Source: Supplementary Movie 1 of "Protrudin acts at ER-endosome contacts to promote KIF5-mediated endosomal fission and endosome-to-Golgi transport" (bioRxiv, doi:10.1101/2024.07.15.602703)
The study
The authors ask whether protrudin, a protein anchored in the endoplasmic reticulum, has a role in the behaviour of the transport tubules that form on early endosomes. They lower its expression by CRISPRi and film endosomes in living cells.

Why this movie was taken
It is the control of a set of three; the other two show cells with guide RNAs against protrudin. The cells are MRC5 human fibroblasts, chosen because they are flat, sorted for low-to-medium expression of GFP-SNX1 and carrying the CRISPRi machinery with a scrambled guide RNA. Green is GFP-SNX1, a sorting nexin that marks endosomes and the tubules that carry cargo from endosomes towards the Golgi. Single panel, widefield microscope at 37 °C, deconvolved. Frames were acquired every 0.5 s, for 85-90 s according to the paper; the file has 143 frames, so the exact span shown is unsure. No clock or scale bar is visible in the first and last frames.

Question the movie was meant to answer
In control cells, how do GFP-SNX1-marked endosomes and any tubules on them behave over time, how long do tubules last, and what becomes of them?

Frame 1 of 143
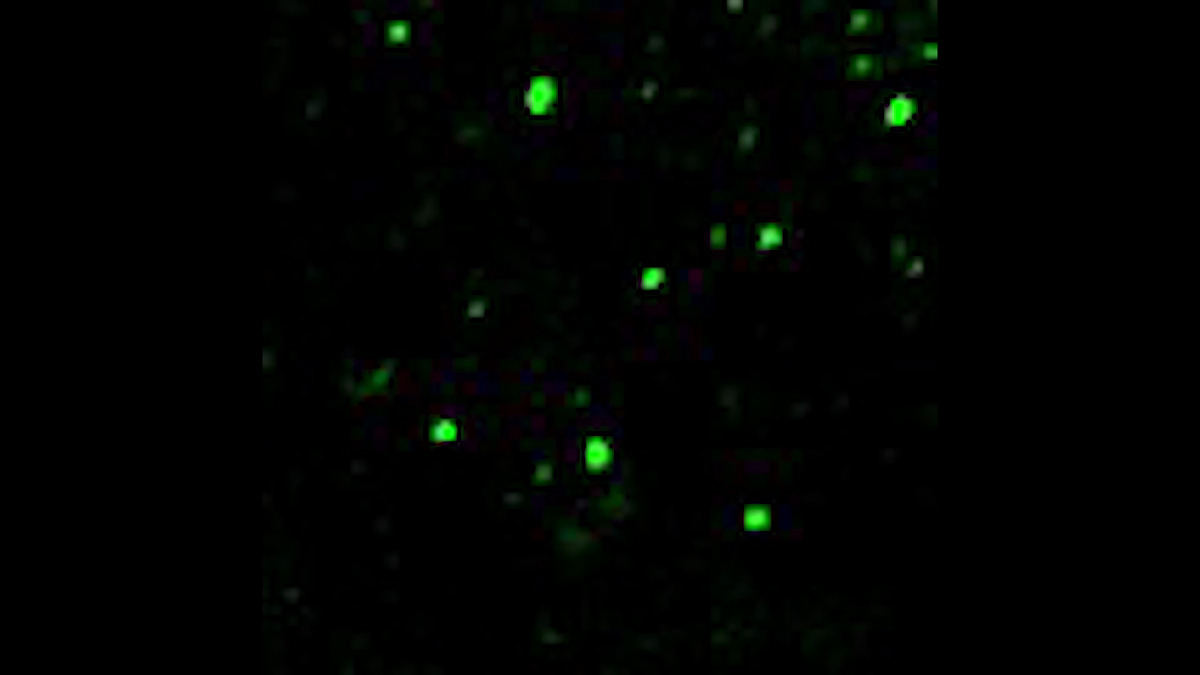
Early endosomes in this control fibroblast are sorting stations: cargo taken up from the surface is either kept for degradation or gathered into narrow membrane tubules and sent elsewhere. SNX1, paired with SNX5 or SNX6, binds endosomal phosphoinositides through its PX domain and senses and stabilises curved membrane through its BAR domain, so GFP-SNX1 should mark both the endosome and any tubule growing from it. In other work, motors pull such tubules along microtubules, actin assembled through the WASH complex helps shape them, and fission at sites of ER contact releases them as carriers. Protrudin sits in the ER and could act at those contacts; this cell, with a scrambled guide, should keep its protrudin and shows the baseline for tubule lifetime and fate.

At this instant SNX1 is concentrated on about ten bright, well-separated endosomes, with many fainter puncta between them that may be small endosomes, detached carriers or structures out of focus. Most of the bright endosomes are compact, and none carries a clear long tubule. A faint, slanted streak near one endosome could be a tubule or two neighbouring vesicles. A single frame cannot separate endosomes at rest from ones between rounds of tubulation, since tubules thinner than the resolution limit carry little SNX1 signal.

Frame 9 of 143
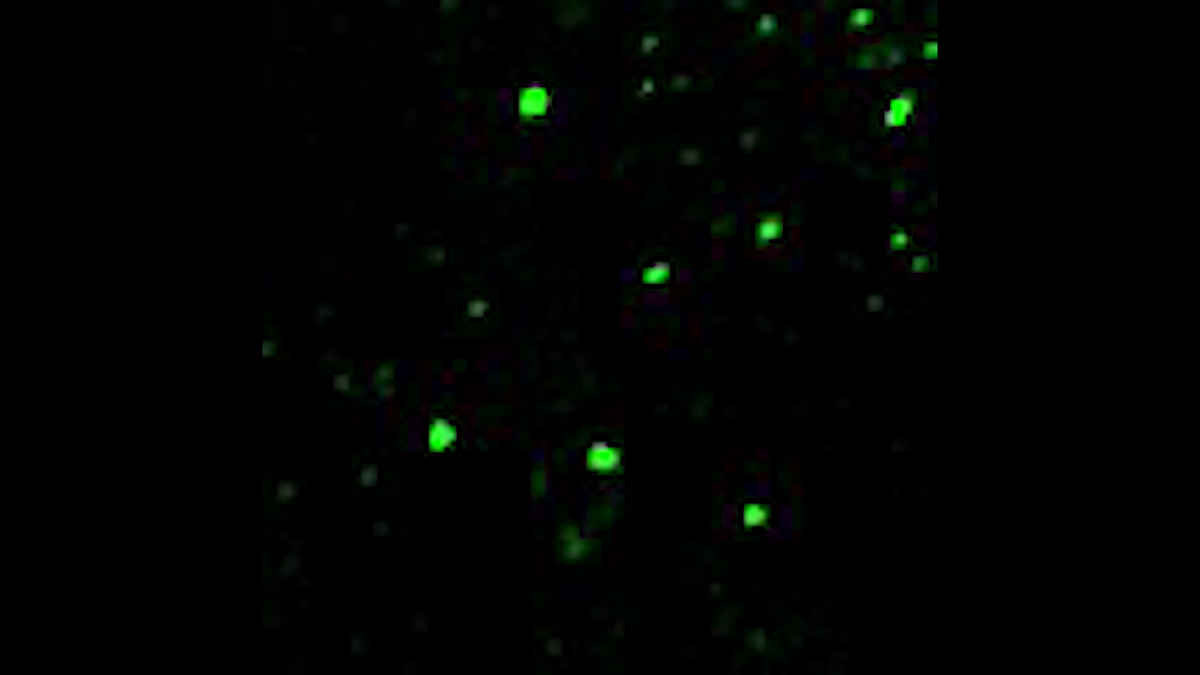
Over about 4 s the larger endosomes hold their places while smaller SNX1-positive structures come and go around them. The main endosomes only jiggle and change outline, as expected if they are tethered by cytoskeleton or ER contacts with short motor pulls. One fairly bright endosome or carrier at the upper left is present at first and gone within about 1.5 s; it either moved off quickly along a microtubule or left the focal plane, since SNX1 would be unlikely to dissociate that fast.

Short-lived extensions are possible. At the right edge of the field a streak appears beside an endosome for roughly a second and then gives way to separate puncta, which would fit a tubule that broke or retracted, or vesicles passing one another. One central endosome briefly stretches and rounds up again, without visibly releasing anything. The slanted streak noted earlier, beside the lower-left endosome, stays in one place throughout and keeps changing between a continuous line, a bent form and separate puncta. A small SNX1-positive tubule or cluster that remodels near the limit of detection fits this at least as well as vesicles that happen to be neighbours. No long, bright tubule forms.

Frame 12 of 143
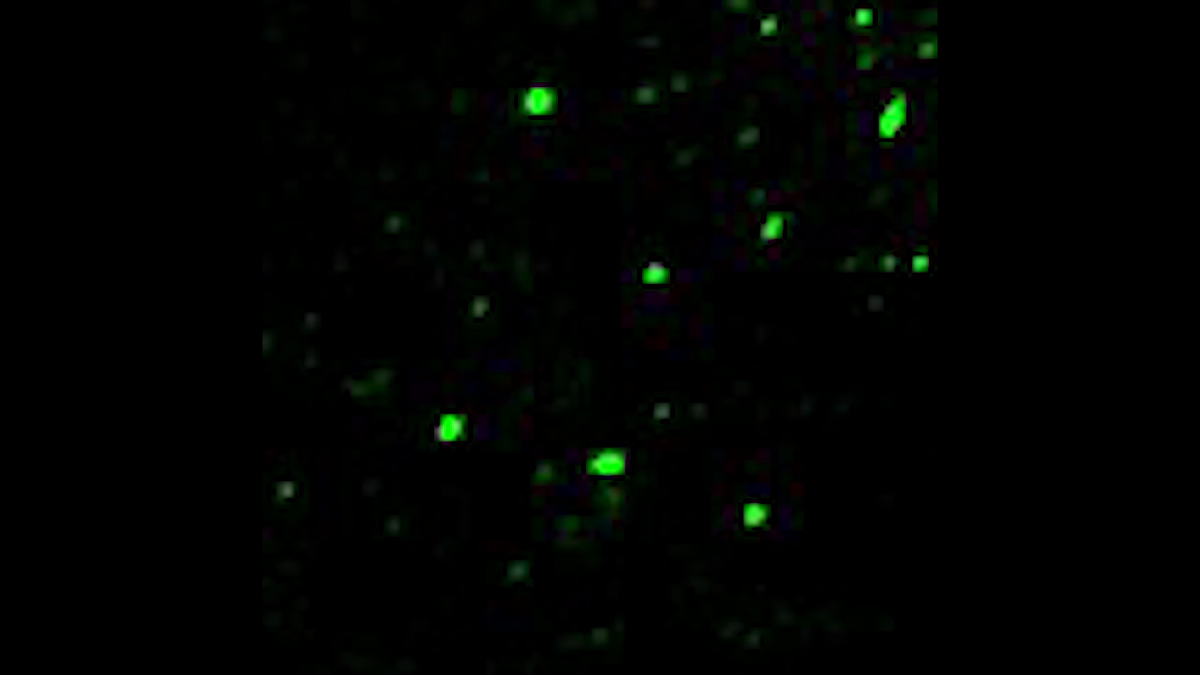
Several SNX1-positive endosomes change shape over these 1.5 s, but none clearly grows a long tubule or sheds a carrier. The clearest case is the endosome near the right edge: it goes from two-lobed to one smooth, slanted ellipse, slightly longer than before. A short SNX1-coated extension beginning to form would look like this, but so would two touching endosomes sliding into line or one endosome turning. The large lower central endosome also broadens sideways. Faint SNX1 signal beneath it rearranges from frame to frame, too weak and broken to tell a thin tubule from drifting vesicles.

Movement is uneven. The lower-left endosome shifts by less than half its own diameter, mostly in the first half-second, then nearly stops; no nucleus or cell outline is visible, so the step cannot be called inward or outward. A small punctum on the right travels for about a second, then pauses and dims beside a stationary neighbour, without visible fusion. Such brief runs and stops probably reflect microtubule motors working against tethers.

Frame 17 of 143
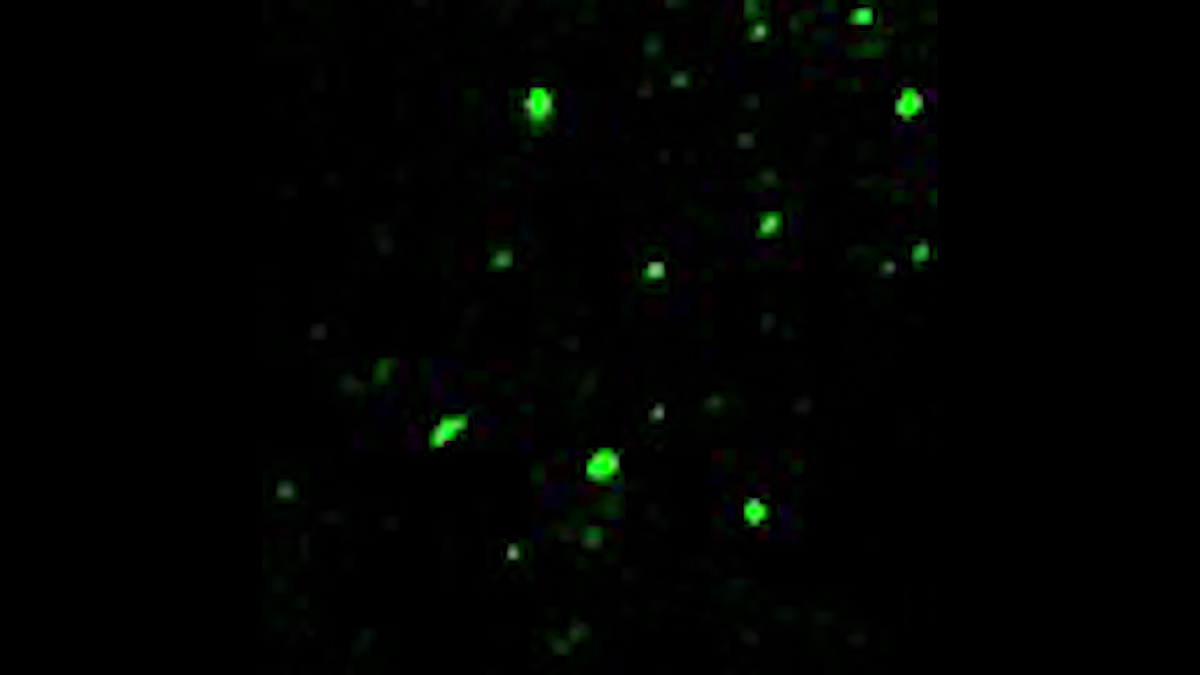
The endosomes are reshaping independently, and the best tubule candidate is now on the lower-left endosome. It was compact at the start, gained a short SNX1-positive projection on its upper-right side within 0.5 s, and stays elongated for the remaining 2 s. That persistence fits a stubby tubule, with SNX1 coating curved membrane while a motor probably pulls on it, though a second small endosome pressed against the first would look the same. No carrier visibly leaves it.

The endosome near the right edge does the opposite: it loses its elongated form within about half a second, then drifts up and outward as a compact body. With no detached piece visible, retraction or turning is likelier than fission, which weakens the idea that a tubule was starting there. The broad lower central endosome also rounds up, mostly after the first second, while the upper-left one lengthens slightly and gains a faint tail, too short to call a tubule.

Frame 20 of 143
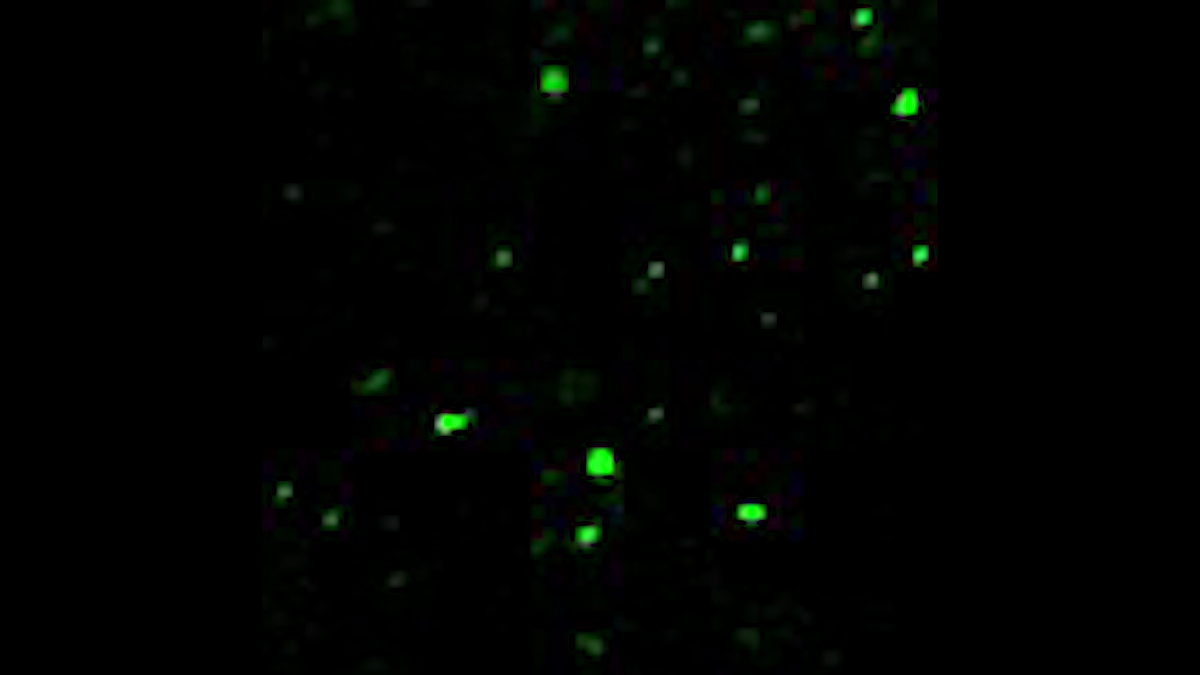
A second small endosome comes up just below the large lower central one. Faint SNX1 signal there gathers into a compact spot that brightens more than twofold over these 1.5 s, as it would if an endosome rose into focus or SNX1-coated membrane collected on it.

A small endosome near the middle of the field meanwhile goes through changes that resemble tubule formation and fission. It starts compact, stretches toward the lower central endosome within 0.5 s, draws out a fainter tail, and by 1.5 s a dim punctum sits just apart from it. SNX1-coated membrane pulled out and cut into a carrier would look like this, but so would a thin neck still joining the two, or a faint vesicle emerging from behind. The endosome itself dims to about half, so tilting or defocus is also possible, and the punctum has yet to move away.

The lower-left endosome keeps its projection, now for about 3.5 s, while swinging to a flatter angle, so its stubby tubule, or attached neighbour, has not been released.

Two endosomes travel. The right central one moves steadily inward, often elongated along its path, and the upper-left one moves off mainly in the last second, losing its faint tail. Both probably ride microtubule motors, so elongation alone is weak evidence for a tubule.

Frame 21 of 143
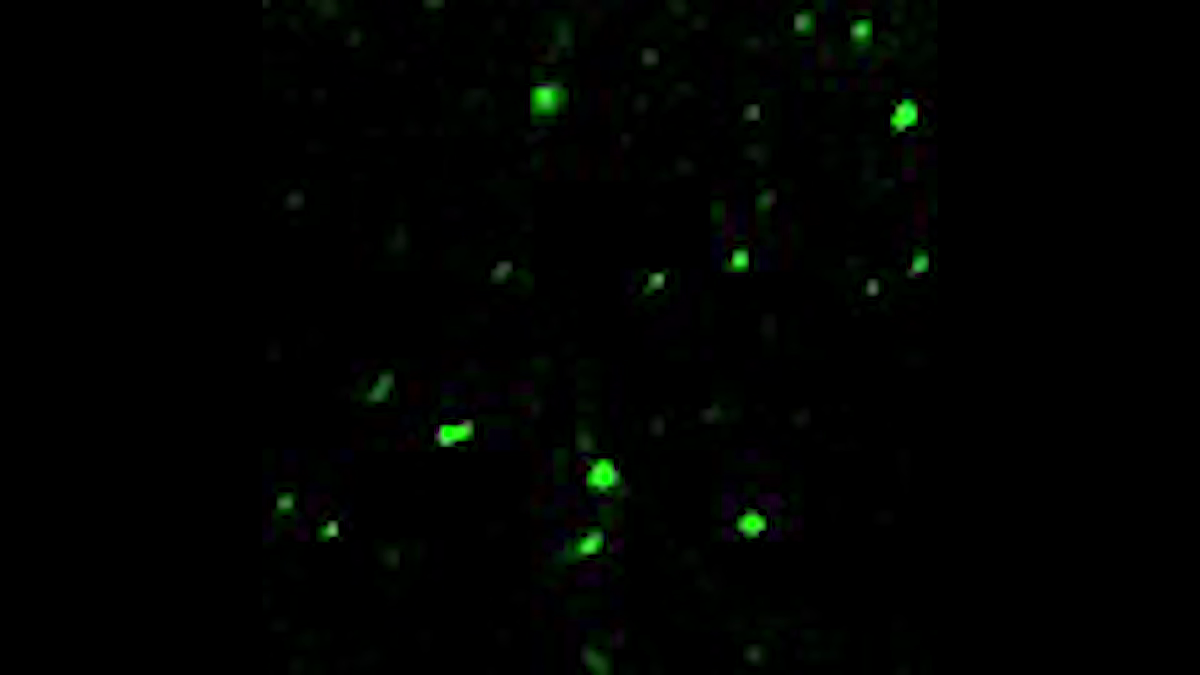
The small central endosome no longer looks as if it has released a carrier. The dim SNX1-positive punctum beside it has merged into one body with a short tail on the same side. This weakens the fission reading in the last note: a thin, unresolved neck may have joined the two throughout, with the tubule now shortening, although a separate vesicle could also have drifted back against the endosome.

The lower-left endosome keeps its projection, now for about 4 s, without visible release, so it remains the best candidate for a stubby, persistent tubule.

The whole field jumps the same way by almost half an endosome's width in this half-second, which is stage movement rather than motor transport. Only the upper-left endosome departs clearly from it: beyond the shared jump it goes part of the way back along its recent path, as a motor-driven endosome would if the opposing motors took over. The right-hand lower endosome rounds up from its wide shape without shedding anything visible. The newly visible endosome below the large lower central one starts to elongate, with a short SNX1-positive tail.

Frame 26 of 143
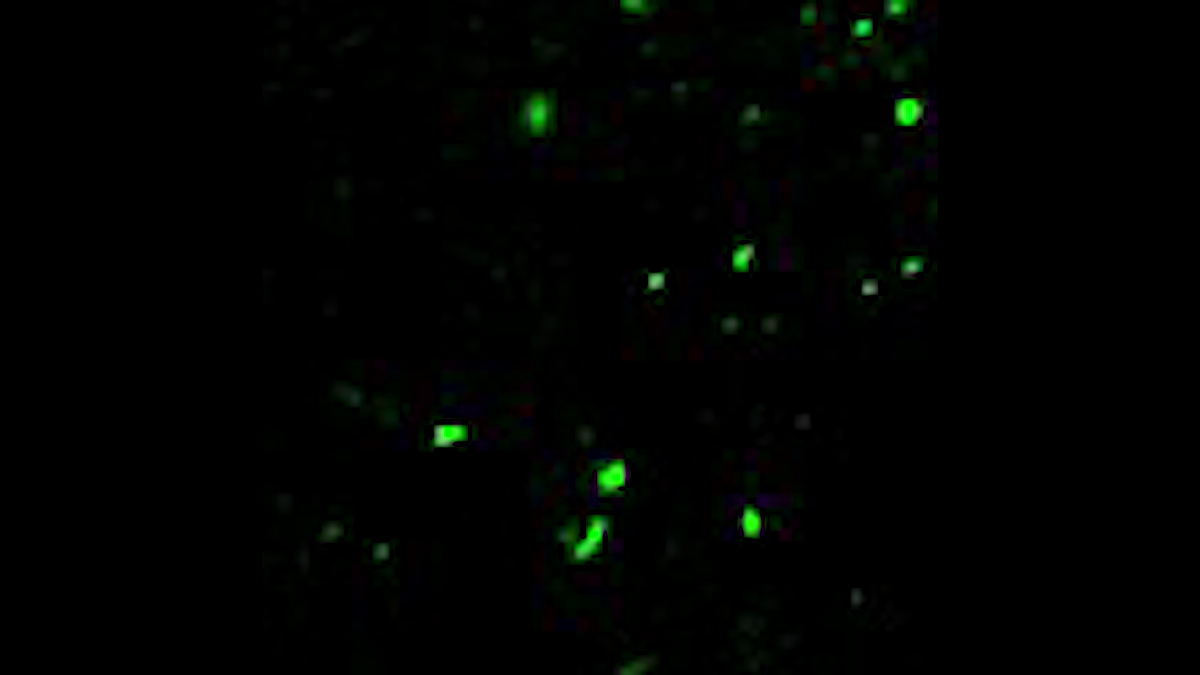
The smaller endosome just below the large lower central one now gives the strongest evidence of tubulation so far. Its SNX1-positive tail lengthens within 0.5 s. By 1 s the endosome is drawn into a curve with a second arm pointing toward its large neighbour and a bright punctum beyond that arm. Half a second later the punctum is no longer there and the arms form a partial loop. By 2.5 s one thick arm remains, with a faint punctum beside it. Motors pulling SNX1-coated membrane in two directions could produce this. The first punctum may have been a swollen tubule tip that retracted, a released carrier or a passing vesicle; fission is not established.

The small central endosome loses its short tail only in the last half-second, leaving no visible fragment, which favours retraction there. The lower-left endosome stays elongated, now for about 6.5 s, so short projections can apparently persist while neighbouring ones remodel within a second.

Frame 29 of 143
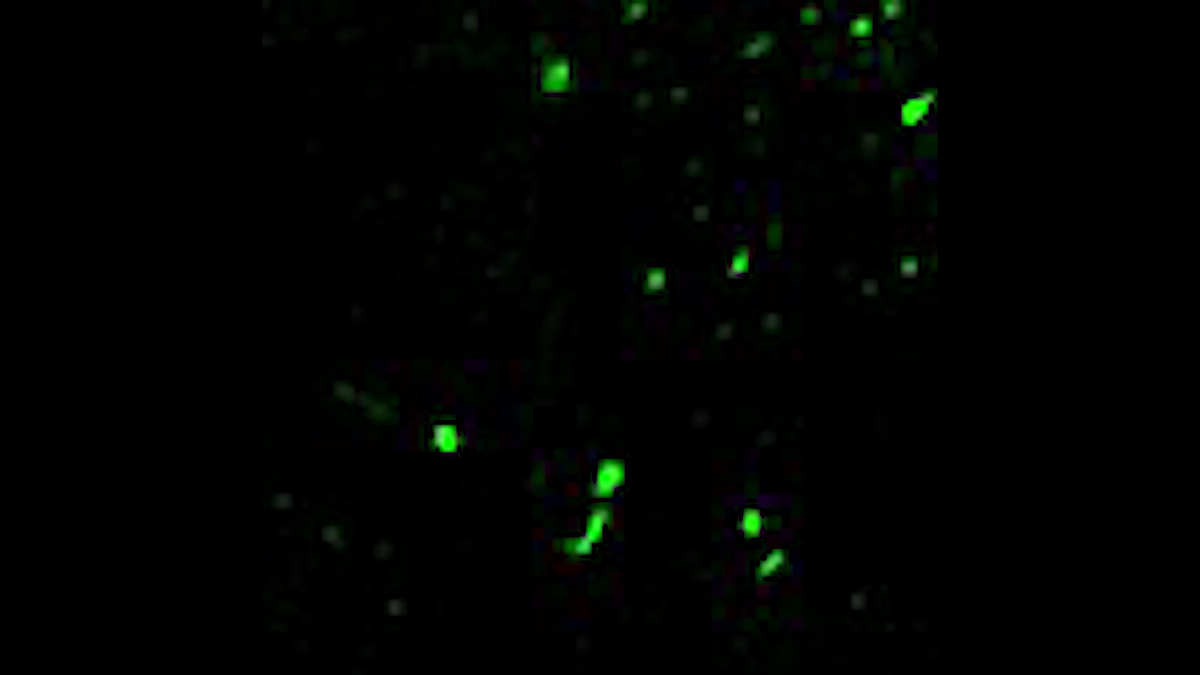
A free, elongated SNX1 carrier gives the clearest view so far of tubular transport. It enters at the lower edge and travels along its long axis, covering long steps for the first second and a much shorter one in the last half-second, when it lies just below the right-hand lower endosome. It keeps its slender shape, as expected of a detached tubule hauled along a microtubule. It came from outside the field, so its release was not seen, and it has not visibly fused with the endosome.

The lower-left endosome loses its projection after about 7 s, mostly within one half-second, without a visible fragment. That favours retraction or turning, though a dim carrier could be missed. The tubulated endosome below the large central one keeps its thick arm and regains a side arm, while the right-edge endosome progressively draws out a tapered tip. The faint streak beside the lower-left endosome, present since the first frame, now reads as a strand between two weak puncta and has swung so that its near end points at that endosome. It may be a thin tubule, although no link to a parent is resolved.

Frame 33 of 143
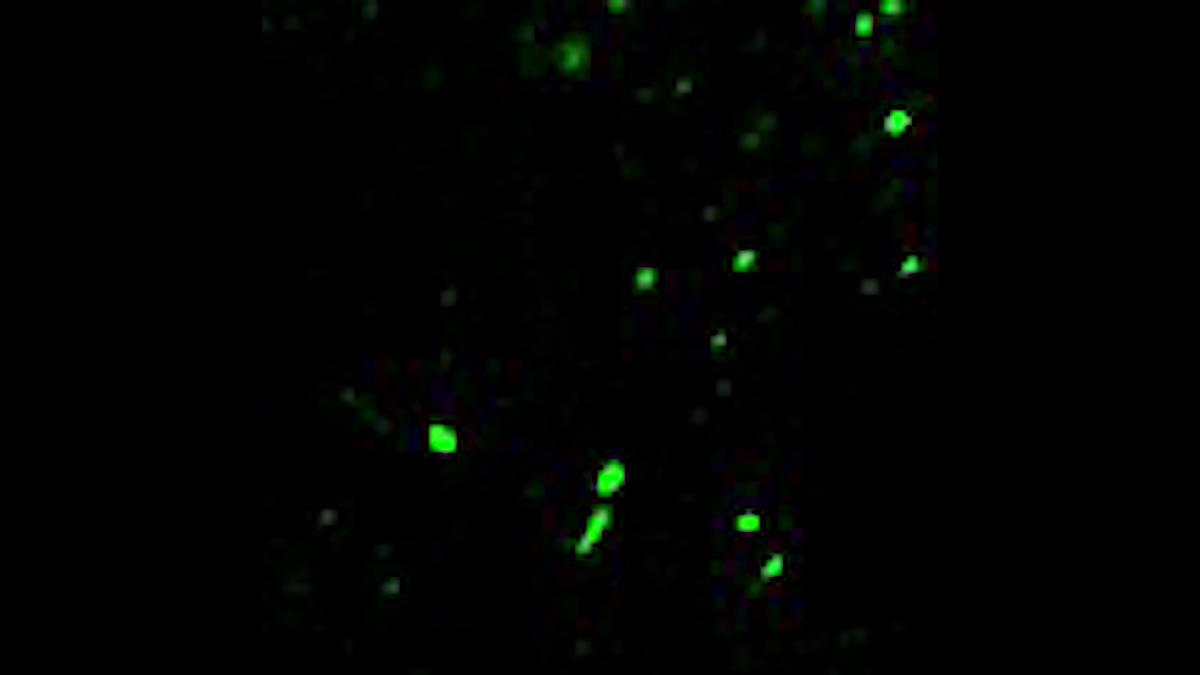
Side projections on these endosomes are being lost faster than the main tubules. The tubulated endosome below the large central one loses its side arm within 0.5 s, but its thick SNX1-coated arm stays straight and slanted for the full 2 s. The right-edge endosome also loses its tapered tip within 0.5 s and later drifts inward as a compact body. Neither visibly sheds a fragment, which favours retraction, though a dim carrier could be missed.

The slender carrier has nearly stopped beside the right-hand lower endosome. It shortens at the end, leaving faint SNX1 signal behind it, but has not visibly fused; it is probably tethered or between motor runs. Near the upper edge, a faint elongated structure comes up against an endosome, then is no longer distinct, compatible with fusion or passing.

The faint strand beyond the lower-left endosome persists, weakly, making a thin tubule likelier than passing vesicles. The upper-left endosome dims and blurs, probably leaving focus.

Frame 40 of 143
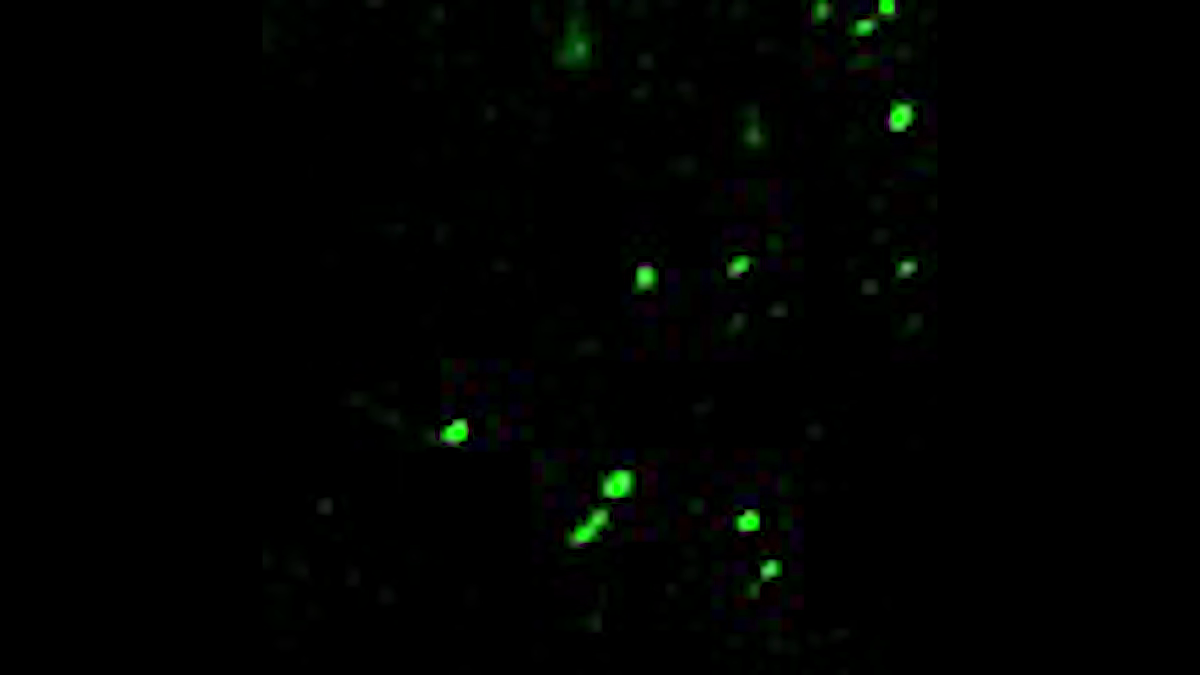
The endosome below the large central one goes through a cycle of tubule loss and regrowth, showing that one endosome can tubulate repeatedly within seconds. Its thick SNX1-coated arm persists for the first 0.5 s, then its far end withdraws and by 1.5 s only a compact body remains, at the end next to the large neighbour. By 2.5 s an arm extends back out along nearly the same line, and it ends long, lobed and flatter in angle. The withdrawn end moved smoothly toward the body and no fragment is visibly released, so retraction then renewed motor pulling is likeliest, although a quickly departing carrier or the arm tilting out of focus would look similar.

The lower-left endosome elongates, rounds up, then stretches along a different axis. At the end it has a faint tail facing the weak strand beyond it, so it could be the strand's missing parent, though no continuous link is resolved and the strand itself fades almost to background by then.

The slender carrier stays beside the right-hand lower endosome, trailing a thin tail with a dim punctum. It remains separate, which supports pausing or tethering rather than fusion.

